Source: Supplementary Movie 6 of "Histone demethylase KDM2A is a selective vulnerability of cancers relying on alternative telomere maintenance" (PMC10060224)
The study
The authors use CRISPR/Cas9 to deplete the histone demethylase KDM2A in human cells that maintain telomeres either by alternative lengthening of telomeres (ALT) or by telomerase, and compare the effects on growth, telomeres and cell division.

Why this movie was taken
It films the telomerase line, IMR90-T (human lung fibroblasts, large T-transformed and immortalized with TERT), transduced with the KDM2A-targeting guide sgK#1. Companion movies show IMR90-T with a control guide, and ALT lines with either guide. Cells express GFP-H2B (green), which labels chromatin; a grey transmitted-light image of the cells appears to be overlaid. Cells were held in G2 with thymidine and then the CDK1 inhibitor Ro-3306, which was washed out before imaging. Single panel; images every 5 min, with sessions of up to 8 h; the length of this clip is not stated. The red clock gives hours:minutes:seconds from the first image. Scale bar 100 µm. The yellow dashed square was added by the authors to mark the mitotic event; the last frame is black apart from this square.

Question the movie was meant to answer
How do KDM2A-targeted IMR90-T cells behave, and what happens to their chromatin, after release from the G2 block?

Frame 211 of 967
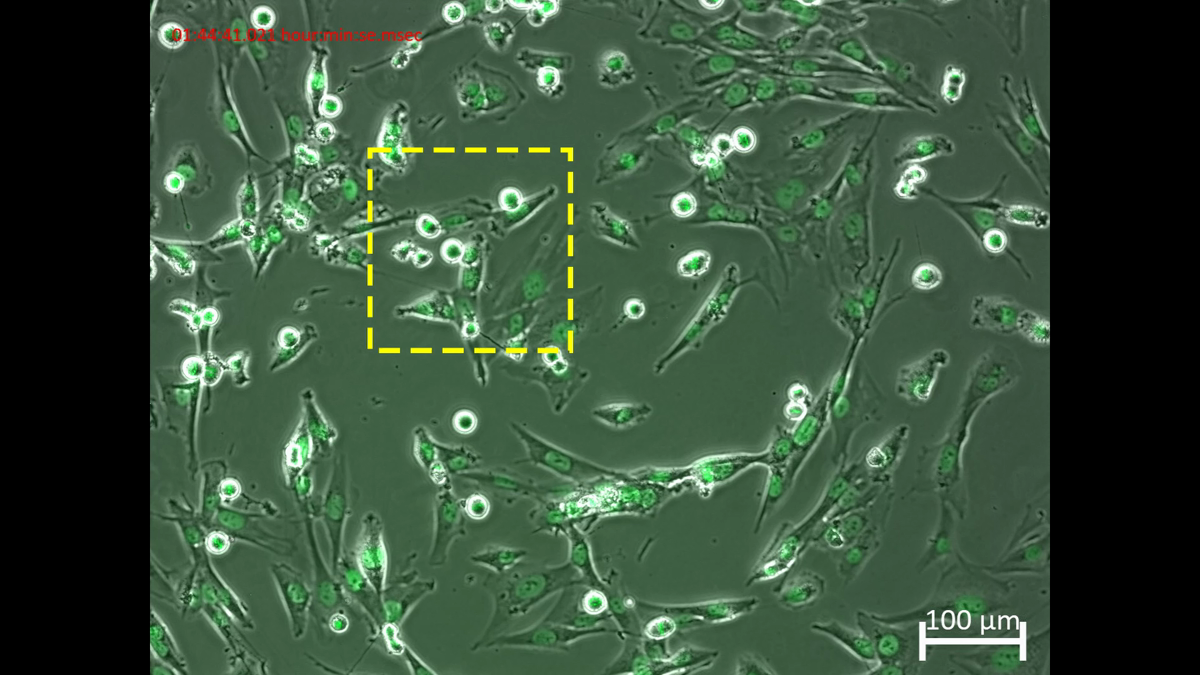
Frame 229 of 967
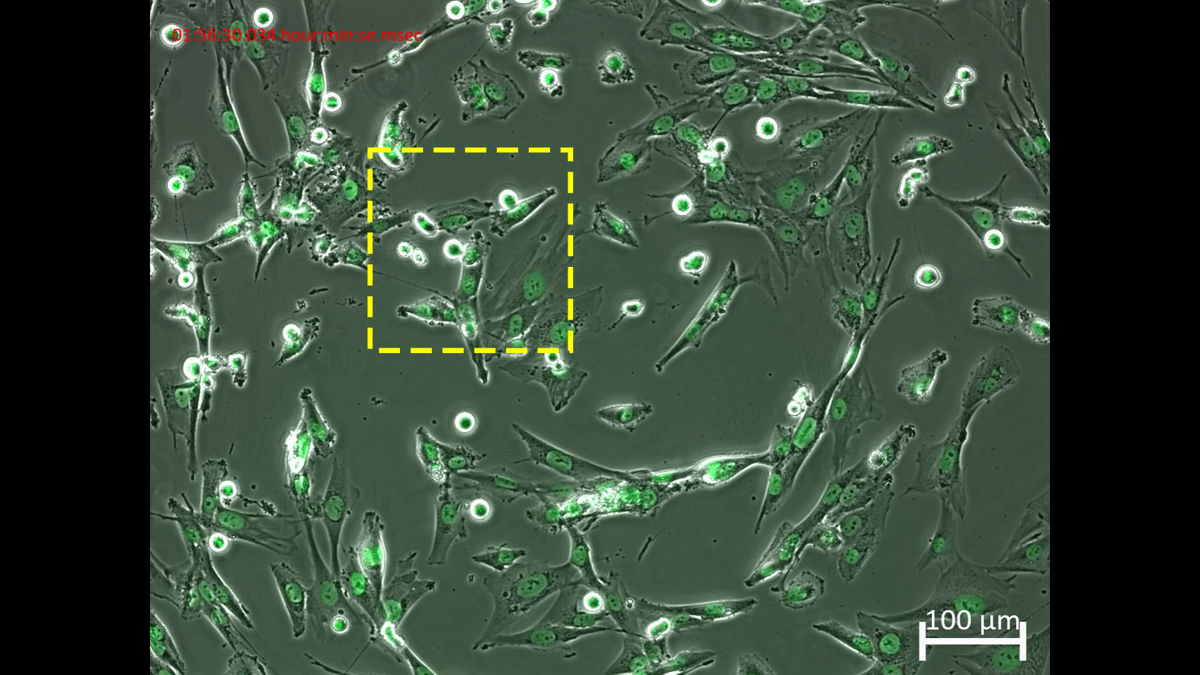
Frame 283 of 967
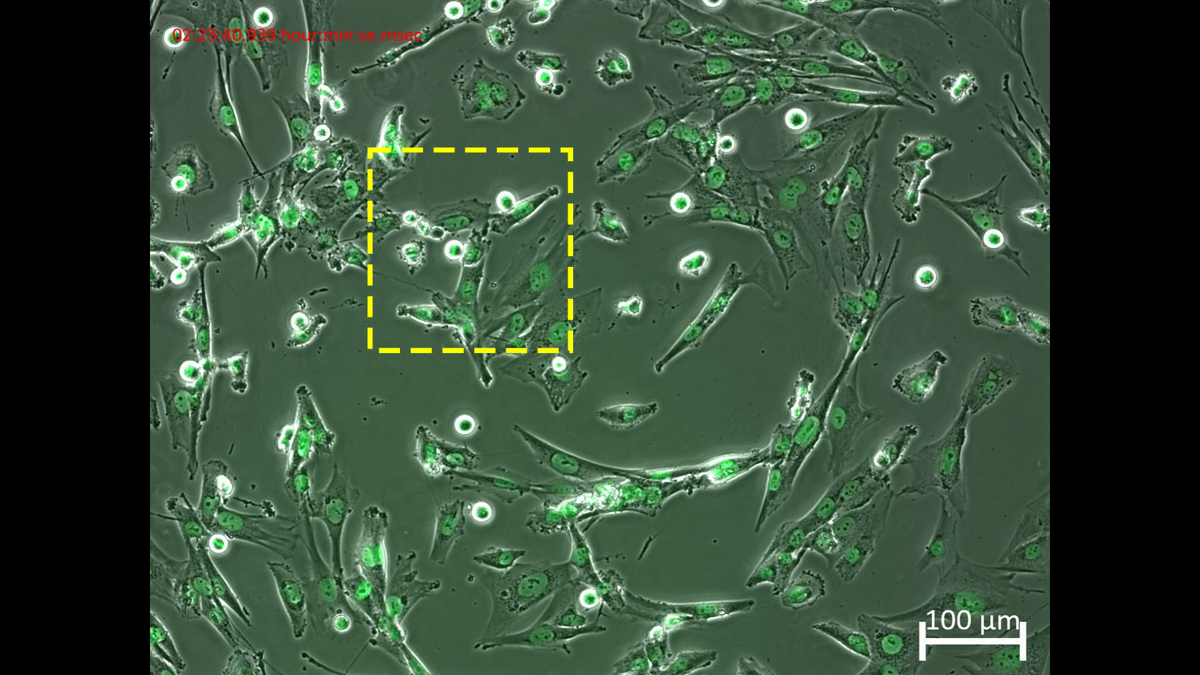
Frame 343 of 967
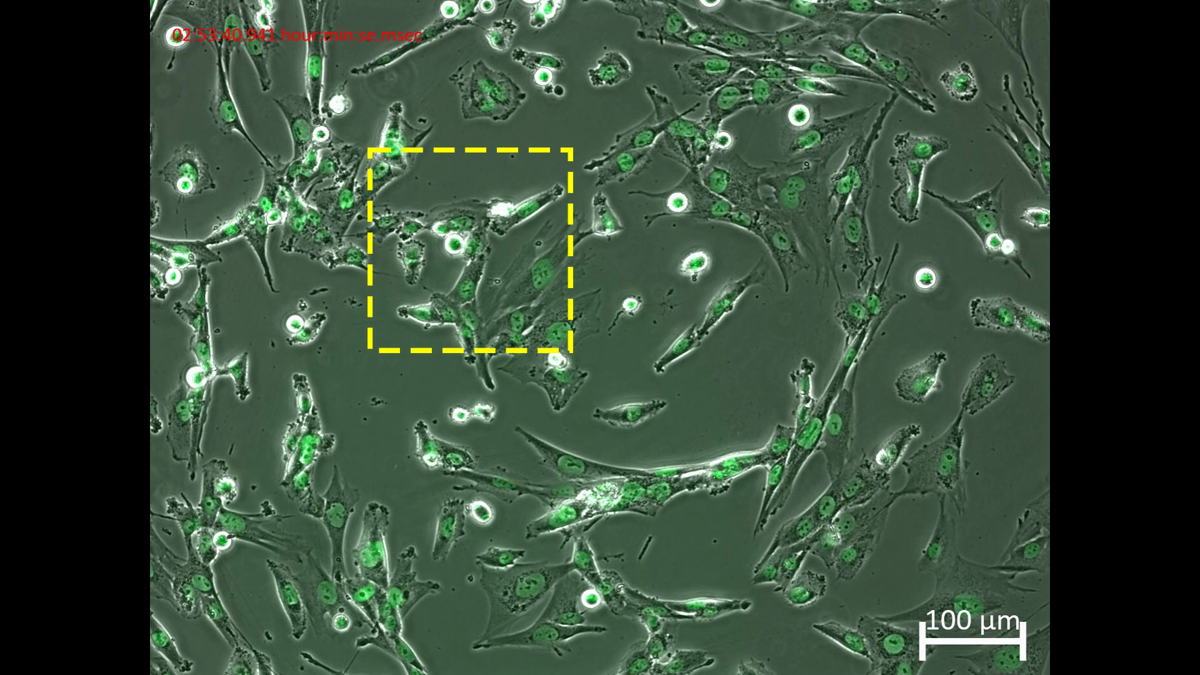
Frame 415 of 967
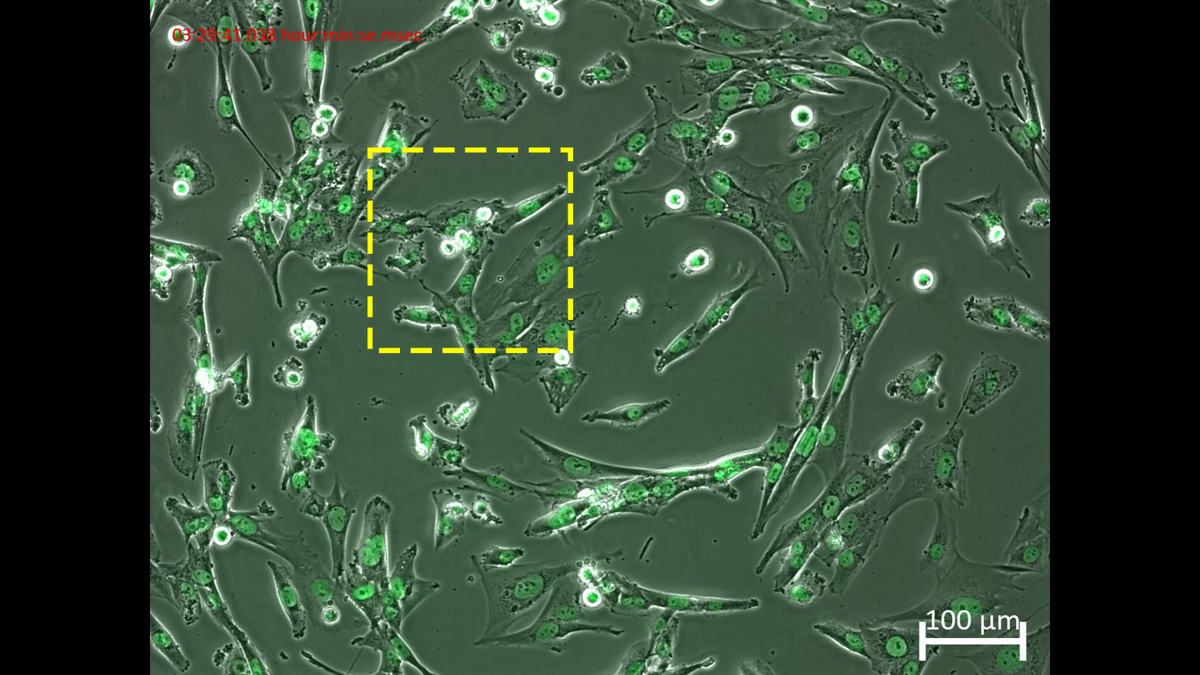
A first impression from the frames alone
Sisters that separated, merged again and stayed ragged while their neighbours flattened. Seen: two H2B sets at 1:32 and two cells by 1:35. The bodies draw together, and by 2:11 two H2B masses lie side by side in one ragged outline. A small ragged body with patchy H2B stays at that place to the end, while nearby marked cells spread within a few hours. Established: furrows can regress before abscission, and abscission in human fibroblasts stalls without adhesion (cited in the notes). Inference: cytokinesis failed after a normal-looking anaphase, giving a binucleate cell that re-attaches poorly. Its metaphase was not one of the longest, so a very long mitosis is not required. Two tightly apposed sisters could look the same.

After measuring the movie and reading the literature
Sister cells touched again, then separated as two
Two newly divided fibroblasts moved back together and for about two hours looked like one cell with two nuclei, but a border reappeared and they moved apart, so this one division did not end in failure; a control pair did much the same.

What cannot be tested comes first. The movie has no membrane or midbody marker, so it cannot show whether the two cytoplasms stayed separate throughout. It can show how the pair ended.

When a cultured fibroblast divides it is round and loosely attached, and the daughters must flatten before they crawl apart. The first reader saw one pair separate, draw back together and stay as a small ragged body, and inferred failed cytokinesis and a binucleate cell.

The first half is real. Anaphase is at 1:33, two bodies at 1:36, and by 2:12 two chromatin masses lie in one ragged outline. Their distance falls from 19 to 5 px by 2:24.

The second half is wrong for this cell. The distance climbs to 13 px at 4:12, 20 at 6:00 and 33 at 7:00. A seam between the nuclei is visible in most of the close phase, is lost from about 3:42 to 4:54, and is a crisp border from 5:03. The left sister moves away. The ragged body at the end is the right sister, with one nucleus. The first reader named this result as what would refute the idea.

Closing up is not rare or special to the guide. Among pairs picked for visibility, 5 of 7 did so in the KDM2A movie and 2 of 4 in the control. One control pair went from 17.5 to 6.1 px and back to 12-17 px, with a border returning and a clear seam at 6:24-6:54.

Not everything fits. Two other closed pairs in the KDM2A movie still hold adjacent nuclei in a shared outline near 7:50. They may be slow sisters or true binucleate cells; I cannot tell, and I make no claim about them or about a guide effect.

The paper shows sisters with touching nuclei as a representative control division, puts abnormal mitosis at about 10% and 14% (P = 0.072), and shows ragged post-mitotic cells with both guides. Cells were on fibronectin. Related fibroblasts are published as showing two close nuclei that suggest regression, yet mostly parting over hours by traction.

So the seen part is one pair that approached, touched and parted. Its mechanism, a persistent bridge or a briefly reopened furrow, is untested. The lasting ragged edge of one sister is one unexplained cell. The finding as written does not merit follow-up.

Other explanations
1) Marked cell became a permanent binucleate cell (first reader). Against: the nuclei leave in separate cells and the ragged body has one nucleus, which is the first reader's own refutation test. About 2%.
2) Furrow reopened partly, then late fission by traction. For: seam unclear at 3:42-4:54; late tension-driven parting is published. Against: a seam is visible in the earlier, tighter phase. About 10%. Untestable here.
3) Identity swap with the neighbouring pair. Against: tracks continuous to about 7:00, nucleus count conserved, right-hand body mononucleate in any assignment.
4) KDM2A effect. Closing up occurs with both guides (5 of 7 versus 2 of 4 hand-picked pairs, too few to compare). Pairs still together at the end: 2 of 5 closed pairs with sgK#1, 0 seen among 2 in control (one lost). This neither shows nor excludes a guide effect.
5) Other pairs (953, 464) are true binucleate cells. Not tested; two apposed sisters would look the same.

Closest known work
PMC5823655 (opened, passages) is nearest: human BJ fibroblasts re-plated on fibronectin show two closely located nuclei suggesting furrow regression, yet most separate over hours through migration tension and few become binucleate. Same: look and late parting on fibronectin. Differs: 3 h in suspension first, bridge markers, no CDK1 block.
PMC6702736 (opened, passages): large-T fibroblasts (BJ-LT) behave likewise after suspension; adherent ones finish abscission in 2-3 h.
PMC9730121 (search result only): review of abscission mechanics.
Left as new: only that such temporary closeness is seen in attached IMR90-T cells after CDK1-inhibitor release; no new process.

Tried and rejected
Hand-seeded tracks failed for the control (830) and main (464) pairs; reseeding worked for control, failed again for 464, so 464 is scored by eye only. Left track of the marked pair after about 7:10 rejected. Pairs 229,485, 994,240, 495,385, 1023,565 and 701,222 were left out of the counts because of crowding. Four literature searches found no closer report in IMR90 cells. A guide comparison was rejected: too few, hand-picked pairs.

